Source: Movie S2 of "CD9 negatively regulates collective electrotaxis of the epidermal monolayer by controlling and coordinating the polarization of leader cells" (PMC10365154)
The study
The authors grow human immortalized keratinocytes (HaCaT) as monolayers in a chamber, apply direct electric fields (EF) through salt bridges, and study how cells at the front edge of a sheet and the sheet as a whole behave, and which signals are involved.

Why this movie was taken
It tests the role of actin polymerization. Four panels of unlabelled cells in greyscale transmitted light (looks like phase contrast): top left, no EF; top right, EF 200 mV/mm; bottom left, cytochalasin B (CB, an F-actin polymerization inhibitor, 5 µg/ml) without EF; bottom right, EF 200 mV/mm plus CB. In the EF panels the printed arrow runs from + (anode, left) to − (cathode, right). Red curves with yellow arrowheads, seen in the last frame, are cell trajectories drawn by the authors. EF stimulation in the study lasted 6 h; frame interval and movie duration are not stated, and no clock or scale bar is visible in the frames shown.

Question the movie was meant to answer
How do the sheets and the cells at their edges move and change shape with or without an EF, and with or without CB?

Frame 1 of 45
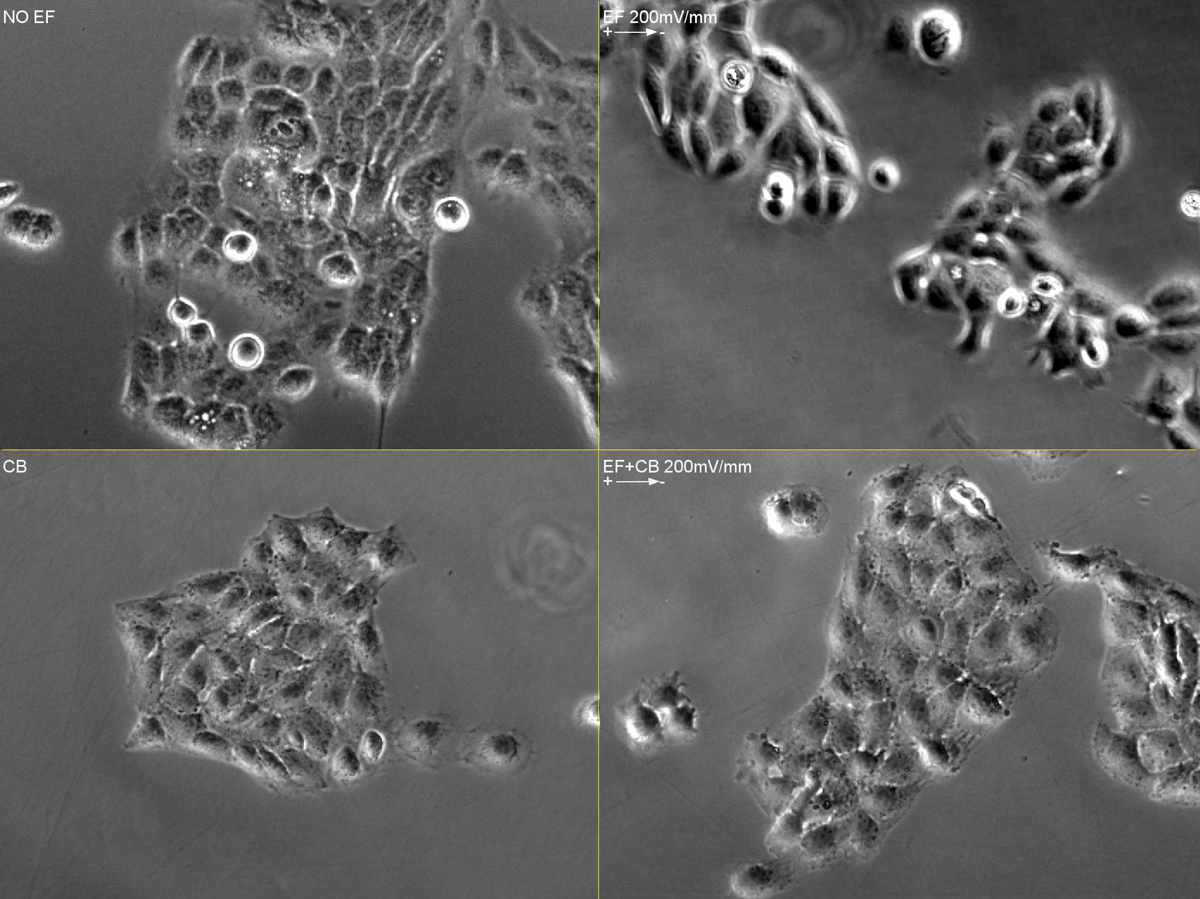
These are colonies of HaCaT keratinocytes, epidermal cells that normally crawl as a sheet. Cadherin junctions, tied to actin, hold neighbours together, while edge cells push out lamellipodia by polymerizing actin at the membrane, grip the substrate through integrins and pull on the cells behind. Fields of this size can steer keratinocytes, but the reported direction differs: toward the cathode in some work (PMC7163358), toward the anode for HaCaT cells, including whole sheets (PMC7753989, PMC11763975). Cytochalasin B caps growing filament ends, so the experiment asks whether the directed response needs new actin assembly.

A single frame cannot show migration, so this is a baseline. The untreated sheet is cohesive, with cobblestone cells and a zone of elongated, aligned ones; its scattered round, bright cells are probably dividing or poorly attached. The field-only cells form smaller, compact islands whose strong phase halos suggest thicker cells, and some edge cells extend away from their group, with no common orientation along the field yet.

Both cytochalasin colonies remain joined and spread, but their margins are ragged. In the drug-only island, pointed corner cells are separated by straight or inward-curving edges, as if held at a few anchor points under residual tension. That probably means the drug is already acting, though the colonies also differ in size and packing, so each is best compared with its own start.

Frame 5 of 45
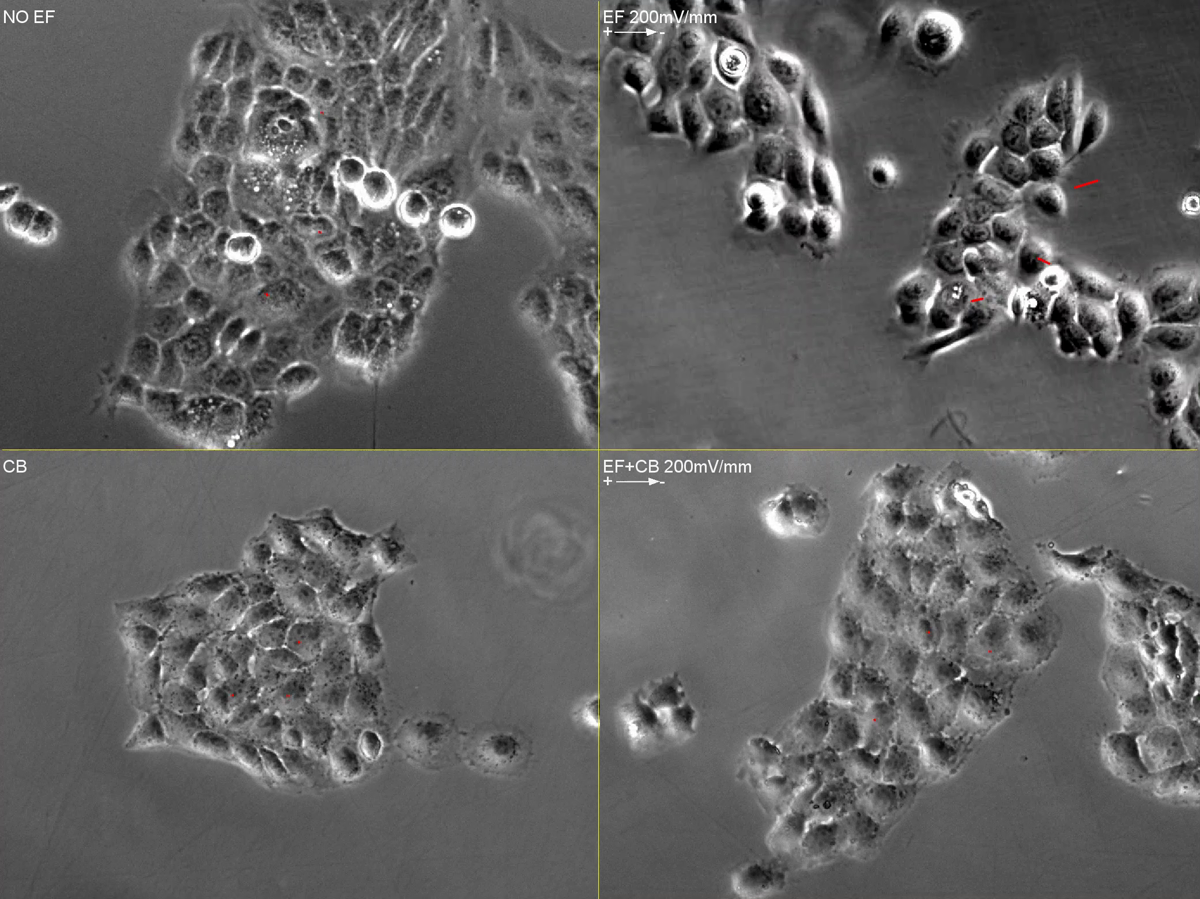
The field-exposed keratinocytes are starting to move as groups toward the anode, the direction reported for HaCaT sheets in other work (PMC7753989). Both islands shift anodally, while a nearby isolated round cell and a substrate mark hardly move, which argues against stage drift. Thin, ruffled lamellipodia appear on some anode-facing margins, while the cathodal side retracts and one cell there is left elongated. Probably the field biases actin assembly toward the anodal front, and junctions pass the pull back through the group. The lower island's anodal corner barely advances, so coordination is still incomplete.

Without a field the sheet is active but shows no common direction: cells fill an internal gap, a lower corner sends out a new protrusion, and another edge retracts. A round cell gives way to a pair, supporting division, and three more cells round up near the sheet's outer edge.

Both cytochalasin-treated colonies nearly keep their outlines, and their tracks remain dots. Blocked actin assembly would explain this, since the field alone does not restore movement. The drug-only island still changes slightly: one corner cell begins to draw away from its neighbours, so existing filaments probably still bear tension.

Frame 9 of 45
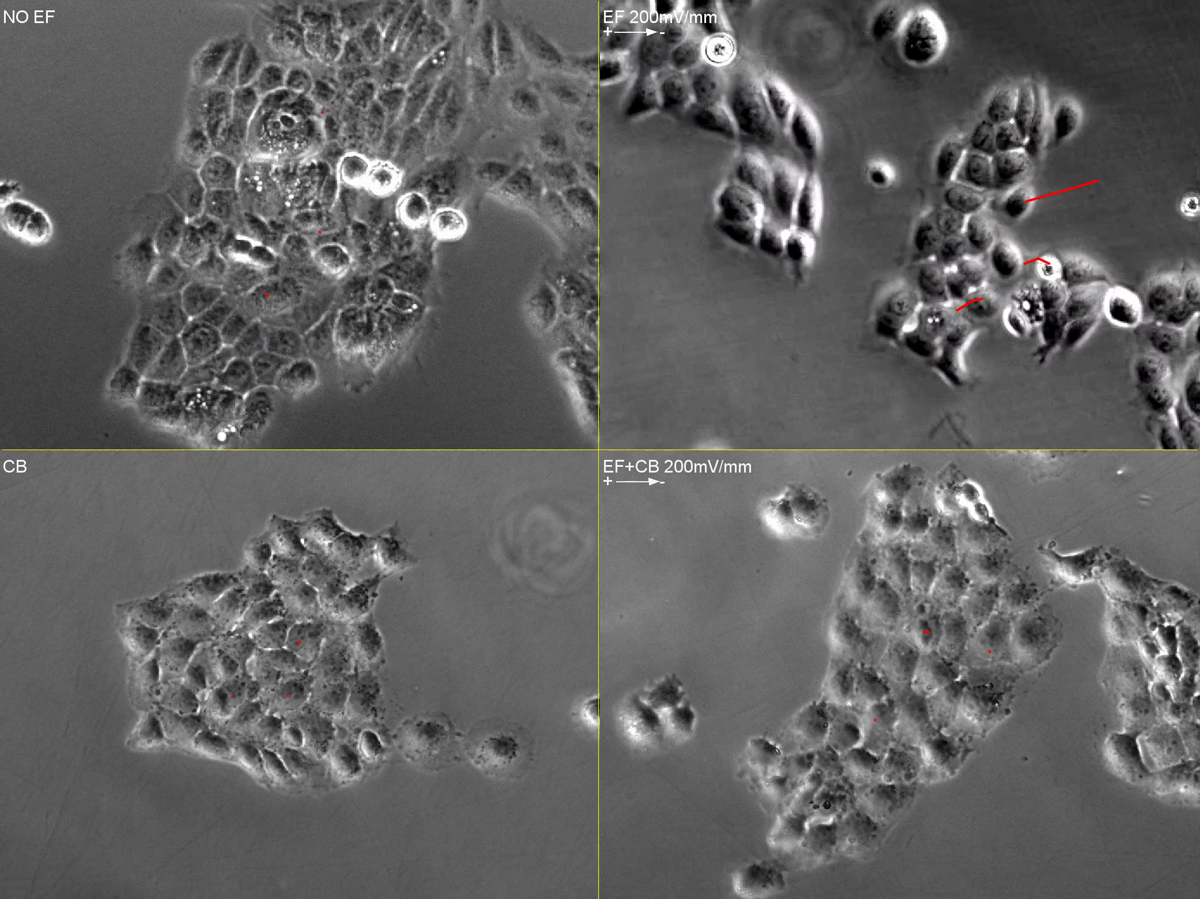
The field-exposed keratinocytes keep moving toward the anode, now more as a unit. Trailing and front cells of the central island advance by similar amounts, while an isolated round cell nearby stays put, so junctions probably keep the group coupled. Its corner cell withdraws its long anode-pointing process and redirects it across the field, so the anodal bias does not control every protrusion. Coupling also has limits: a gap widens behind the island, next to a vacuole-filled, probably unhealthy cell that hardly moves. In the lagging cells beyond it, one rounds up, possibly for mitosis.

Without a field, a bright round cell splits into two, but tracked cells stay in place. The lower corner protrusion noted earlier is withdrawn, so protrusion continues without being converted into sheet travel.

Both cytochalasin colonies stay in place while some cells begin to dome up, and the drug-only corner cell draws farther from its neighbours. The field-treated colony shows no anodal shift, strengthening the case that this migration needs actin assembly, although general loss of motility would look the same as loss of direction sensing.

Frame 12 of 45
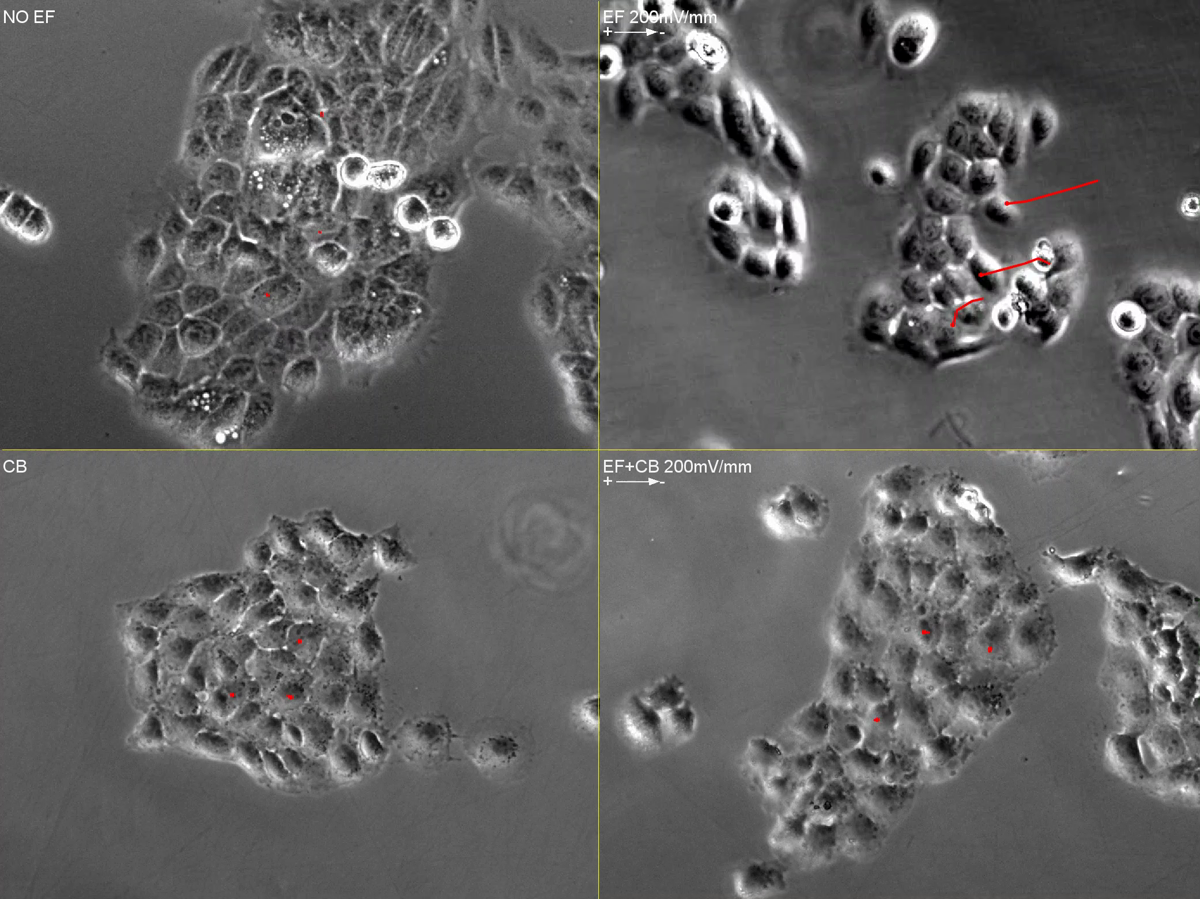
The field-exposed keratinocytes continue toward the anode, and traction still seems to pass through the whole group. Rear and front cells of the central island advance together, while the isolated round cell stays put. Thin, ruffled lamellipodia persist on the anodal margin, where the authors briefly place an arrow, consistent with actin assembly biased to that side. The bottom edge cell stretches along the margin with its tail toward the cathode, probably dragged by its neighbours. Behind the gap, the lagging group also draws in its cathodal edge and side process, though its vacuole-filled cell barely shifts. Migration continues as a cell in the smaller island rounds up, probably for mitosis.

Without a field, the bright divided pair flattens back into the sheet, which shows no net travel. Another of its round cells has become granular and irregular, an early sign of possible death.

Under cytochalasin both colonies hold position, but cells in each dome up and their pointed margins soften, with or without the field. Myosin can probably still contract existing filaments, but this produces no migration.

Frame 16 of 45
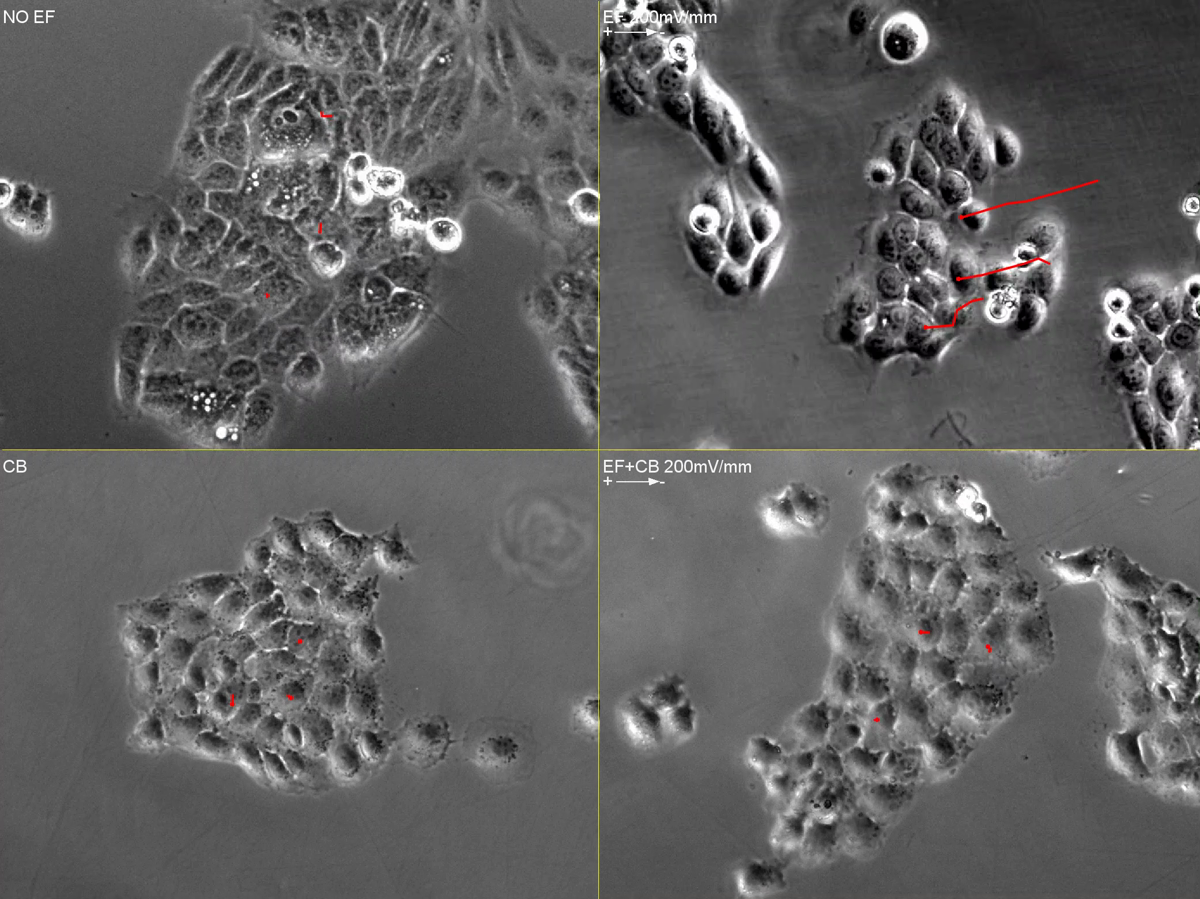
The field-exposed keratinocytes keep travelling toward the anode as a coupled sheet, with broader, more ragged lamellipodia along the central island's anodal side. Its rear cells advance too, and its front now reaches the stationary round cell, so the island comes to it. The bottom edge cell's long cathodal tail shortens and small points spread across the field, probably as tension is released and new adhesions form. The lagging group follows, although its vacuole-filled cell moves much less. In the smaller island, cells close an internal opening and lengthen roughly across the field while the whole group moves anodally; its round cell has not visibly divided. In the cathodal colony a round cell splits in two, so division continues during exposure.

Without a field, another round cell divides and a neighbouring one becomes irregular and blebbed, either respreading or dying. Tracks remain short and share no direction.

Both cytochalasin colonies stay joined and in place, yet they keep reshaping. Cells dome further and the pointed margins grow blunter in both, and the drug-only corner cell now stands out beyond an open bay. Slow contraction or failing spreading would explain this, and neither produces migration.

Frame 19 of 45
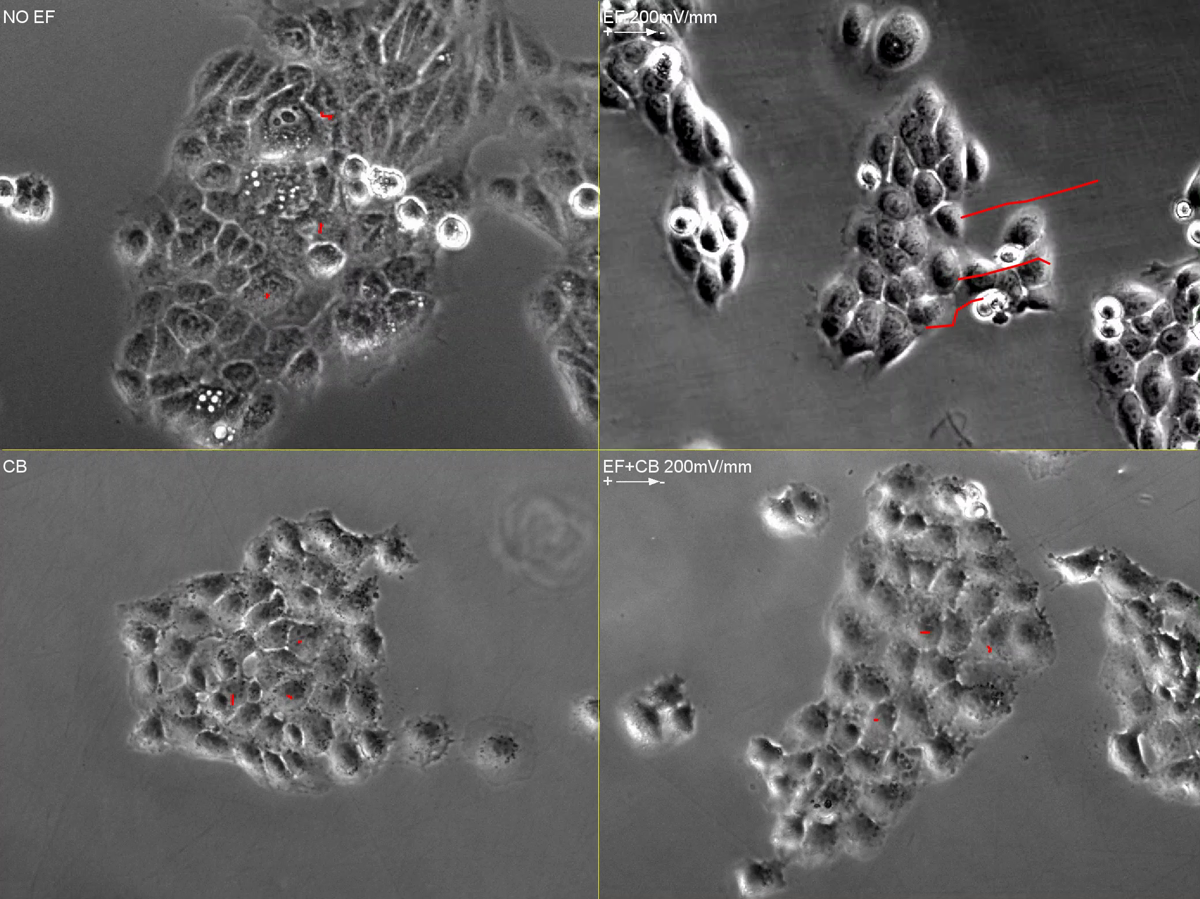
The field-exposed keratinocytes keep migrating toward the anode, and contact now recruits cells that had been passive. The round cell at the central island's front stayed put until the island reached it. Now it shifts anodally with its neighbours while a substrate mark stays fixed, so it is probably being pushed or carried through adhesion. The straggler behind rejoins the island, and the lagging group narrows the gap. Its vacuole-filled cell also moves, probably dragged. The authors' arrows mark thin lamellipodia on the anodal margin, while the lagging group's cathodal edge is drawn taut. The smaller island advances faster than the central one, its cells becoming more compact, and a large isolated round cell starts to flatten and respread.

Without a field, the irregular, blebbed cell becomes smooth and round again, which makes death less likely though not excluded. Marginal cells change shape without net sheet travel.

Both cytochalasin colonies are essentially unchanged, showing neither the protrusion nor the retraction that the migrating islands use.

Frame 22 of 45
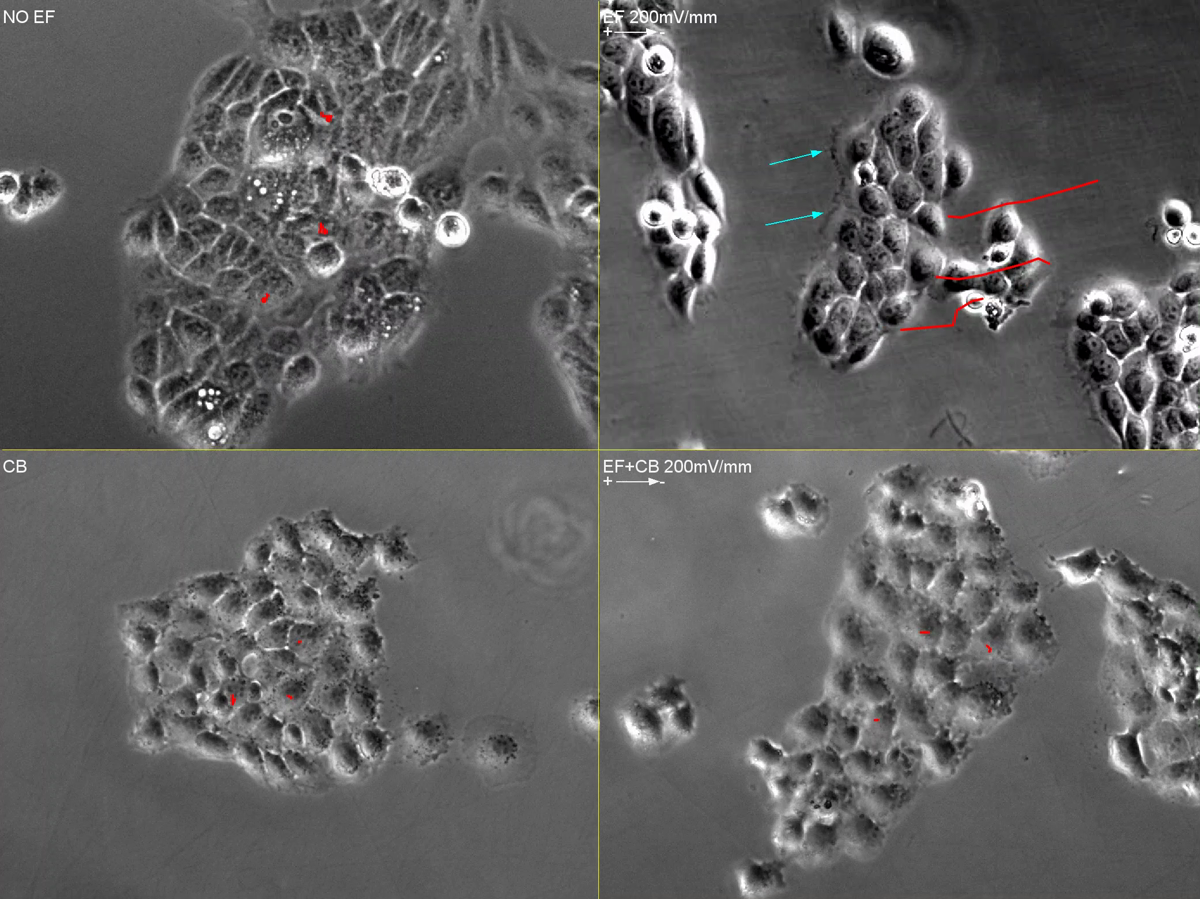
The field-exposed keratinocytes keep migrating toward the anode, and the lagging group now makes contact with the rear of the central island, nearly closing the gap. Its vacuole-filled cell advances much less, so junctional pull does not move every member equally. At the central island's front, which the authors mark with arrows, thin ragged lamellipodia now extend past the bright round cell. That cell hardly moves while its neighbours advance around it, so being pushed or carried, as I suggested earlier, is now less convincing; it is more likely being enclosed as a weakly coupled obstacle. The pair of cells above the island also drifts anodally, and the larger one stays compact rather than respreading, which suggests that a large sheet is not required for the response.

Without a field, cells change shape and some round cells flatten, but tracks stay short. Both cytochalasin colonies remain essentially unchanged, with no new lamellipodia and no anodal shift.

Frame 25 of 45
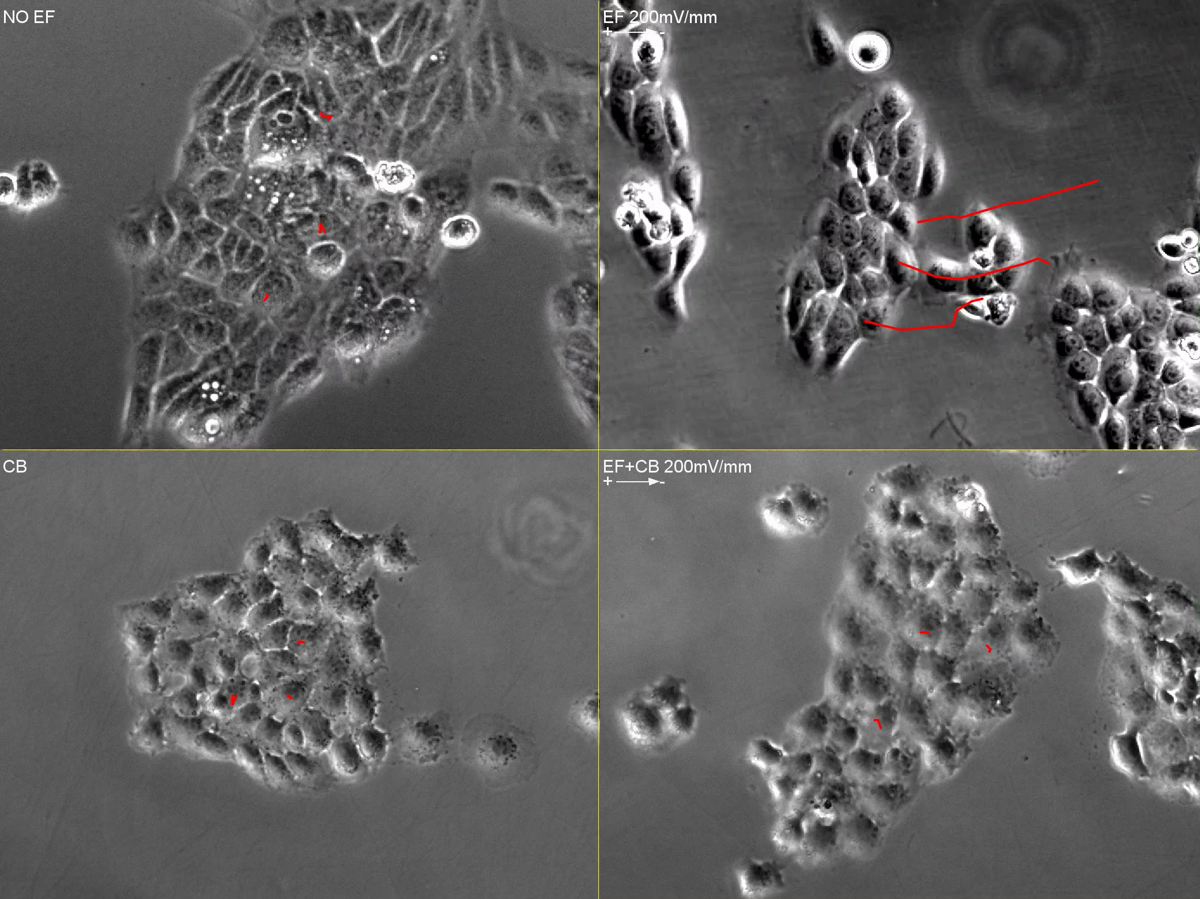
The field-exposed keratinocytes keep migrating toward the anode, but coupling between groups fails where contact was slight. The central island pulls away from the lagging group it had just touched, reopening a narrow gap, so that contact had probably not matured into a load-bearing junction. The lagging group still advances while its vacuole-filled cell stays behind. The bright cell within the island holds its place and narrows to a small dark core wedged between passing neighbours, one of which is drawn into a slender shape beside it; this supports enclosure. Lower cells lengthen across the field, and the cathodal colony also moves anodally behind ragged lamellipodia. The larger cell of the pair above rounds up fully, probably for mitosis, while drifting anodally. In the smaller island, round cells abruptly turn blebbed, either dividing or dying.

Without a field, a lower corner cell draws out a pointed process, but tracks remain short. Both cytochalasin colonies hold position; their slight track changes share no anodal direction.

